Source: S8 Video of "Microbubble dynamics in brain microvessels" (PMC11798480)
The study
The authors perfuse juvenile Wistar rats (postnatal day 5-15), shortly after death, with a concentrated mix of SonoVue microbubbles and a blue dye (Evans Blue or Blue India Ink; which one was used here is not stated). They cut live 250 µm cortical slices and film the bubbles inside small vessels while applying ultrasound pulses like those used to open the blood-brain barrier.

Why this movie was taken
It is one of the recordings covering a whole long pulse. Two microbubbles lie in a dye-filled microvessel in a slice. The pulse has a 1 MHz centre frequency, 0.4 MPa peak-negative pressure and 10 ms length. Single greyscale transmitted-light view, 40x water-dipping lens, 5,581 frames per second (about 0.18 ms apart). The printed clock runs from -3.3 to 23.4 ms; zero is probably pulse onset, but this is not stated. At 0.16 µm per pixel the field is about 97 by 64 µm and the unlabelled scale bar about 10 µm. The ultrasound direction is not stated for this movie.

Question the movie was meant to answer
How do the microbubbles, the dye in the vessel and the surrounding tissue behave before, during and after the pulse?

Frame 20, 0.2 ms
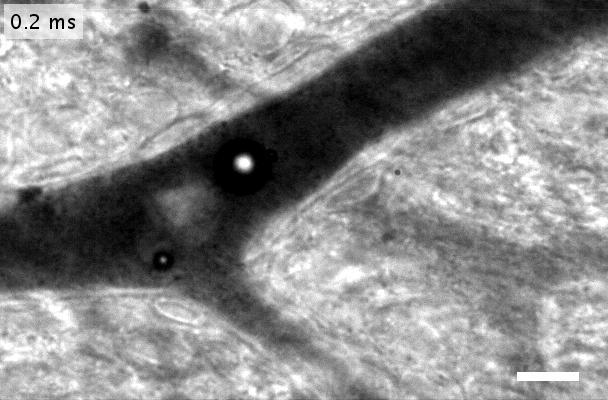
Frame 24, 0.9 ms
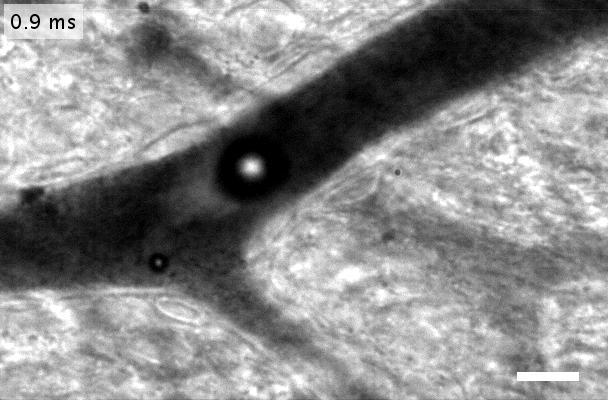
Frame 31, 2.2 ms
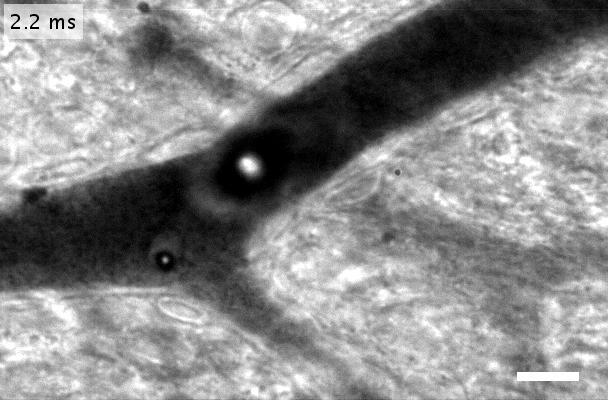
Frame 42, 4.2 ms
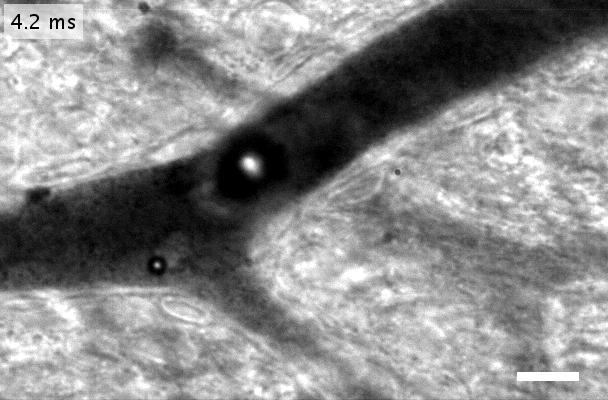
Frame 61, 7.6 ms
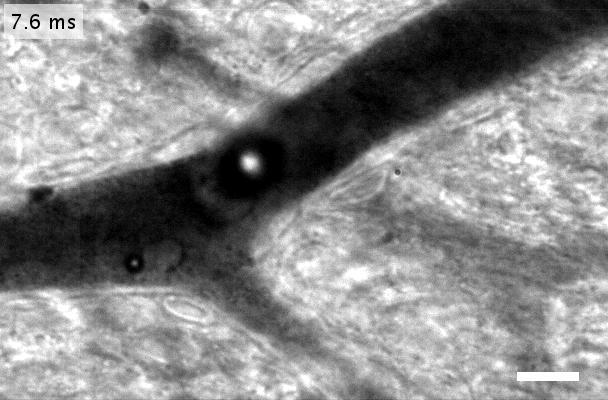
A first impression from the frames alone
Wall cell profile beside the driven bubble flattens in the pulse and ends shorter, brighter and more domed. Frames: before the pulse the profile is long and slender with a fine curved outer line. During the drive the outer line flattens and partly breaks into streaks along the wall. After the pulse the profile becomes a bright, plumper dome, and it stays so to the end. The oval wall nucleus below the fork keeps its form, so this is not a change across the whole field. Inference: an endothelial or mural cell nucleus may be deformed by the wall strain. Alternatively, the bright lens may be a perivascular gap opening as the vessel is pulled away from the parenchyma. Strain at a single wall cell, or separation of wall from tissue, would be closer to a barrier mechanism than the average tissue displacement.

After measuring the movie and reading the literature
Driven bubble narrows brain vessel, tilting wall profile
In one recording, an ultrasound-driven bubble in a rat brain vessel narrowed the vessel beside it by about 2 micrometres and tilted a lens-shaped profile in its wall; about two thirds of the narrowing remained 13 ms after the sound stopped, but the profile did not become measurably plumper.

A lens-shaped profile lies in the vessel wall beside a bubble driven for 10 ms. The first reader saw it flatten, then end shorter, brighter and plumper, and suggested a deformed nucleus or a gap opening outside the vessel. This is one profile in one movie.

The tests that could settle it, a focal series and cell labels, do not exist, and the one comparable lens in another movie does not repeat it. In S5 Video, at lower pressure, the lens keeps its form, the wall above the bubble moves outward, and the vessel next to the bubble does not narrow (42, 43, 41 px). S4 and S6 cannot be tested.

The profile does change with the pulse, from frame 21 to frame 76. Its outer line is slightly straighter and fainter in the drive and slightly more curved afterwards, by 1-2 px. But it does not thicken (23.8 to 23.4 px), its traced area falls 8%, and its brightening is 177 to 185. Plumper is not supported.

The larger event is that the vessel narrows at the bubble. The lumen width, measured without following any tissue, goes from 105.8 to 91.7 px and ends at 96.0 px: 2.3 um of narrowing, with 1.6 um left after 13 ms. This holds at four grey levels at the bubble, with one contrary value nearby (s40 at level 140). Far along the vessel there is no such narrowing. Direct matching shows tissue on both sides shifted toward the bubble, while distant tissue and the control nucleus stay within 1 px. My earlier step-by-step tracks close to the bubble carry errors of 2-5 px, so their sizes are not used. The profile rotates by 7-9 degrees.

A gap outside the vessel is unlikely, because the lens does not thicken and the tissue outside it also moves inward. Reshaping of a nucleus is not excluded: motion plus blur matches only to r=0.85. Tilt out of focus could explain part of this, and dye-poor fluid beside the bubble could shift the apparent edge.

What pulls the wall, what cell the lens is, and whether the barrier is affected were not tested.

The paper shows this recording in S5 Fig for streaming only. Its Fig 4 maps pull toward the vessel in 2 of 3 other cases, without residue. Sustained wall deformation is known in chick membrane at higher pressure, while a hydrogel recovers mostly in 1-2 ms. The residue in brain is a modest new case of a known kind.

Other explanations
1. Reshaping of the nucleus or cell itself: 0.12. For: sagitta 5.7 to 6.7 px and the non-affine remainder. Against: no thickening, area down 8%, small affine strain (poor fit).
2. Perivascular gap opening: 0.05. Against: thickness between outer line and lumen edge does not grow, and tissue outside the line also moves inward, (2,3) px.
3. Defocus or out-of-plane tilt as the whole cause: 0.13; a likely contributor. For: whole-field sharpness drops about 6% at frame 21, r only 0.85. Against: sharpness recovers to 2.05 of 2.27 while narrowing stays; inward motion on both sides. The slope of a round wall could turn a z shift into some apparent narrowing; this cannot be excluded.
4. Pale, dye-poor fluid beside the bubble moving the apparent lumen edge: a contributor. It touches the bubble end of the profile from about frame 74. It cannot explain the tissue matches outside the lumen.
5. Uncorrected field drift: excluded for the narrowing, since width does not depend on it and far stations do not narrow by more than about 0.5 px at level 95 or by more than 0.2 px at the other levels.
6. Vasoconstriction (S1 File mentions it in larger vessels): unlikely, onset is within one 0.18 ms frame (established knowledge on muscle speed).

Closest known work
Nearest: PMC11798480 (source, opened). Same: millisecond displacement toward the vessel in 2 of 3 mapped cases in Fig 4. Different: this recording is not mapped, and neither residue after the pulse nor the wall profile is described.
PMC10945333 (opened, passages): chick membrane, mostly local wall deformation including invagination, at 1-3.5 MPa, with sustained deformation defined at 1 s. Different: tissue, pressure, no single wall profile. Its introduction cites mesentery invagination and endothelial detachment seen by histology and electron microscopy.
PMC7605868 (opened, passages): a bubble indents a hydrogel channel outward in a 10 ms, 1 MHz pulse, recovering typically in 1-2 ms, with a small discrepancy often left. Different: outward, gel, nearly full recovery.
PMC5038340 (abstract opening only): oscillating bubble deforming a soft layer at 17-20 kHz.
Left as new: a single-case measurement of inward narrowing in brain at 0.4 MPa that is mostly unrecovered at 13 ms, with a tilted wall profile. Searches in checks found no match; the index covers open papers only.

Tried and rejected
Fixed-box brightness (155 to 174): the lens moves through the box. Direct matching with a 14 px limit and no rotation or drift removal: saturated. Sequential tracks beside the bubble: kept for direction only after failing the forward-backward check by 2-5 px. Affine fit of frames 68-74 (39 deg, 0.81 strain): false solution; affine blur hit its 2 px limit in most profile fits. S5 lens row trace hit the window edge and its end patches slid; S5 widths at x=245 include the bubble itself and x=380 is a junction. Phase correlation failed on a software argument.

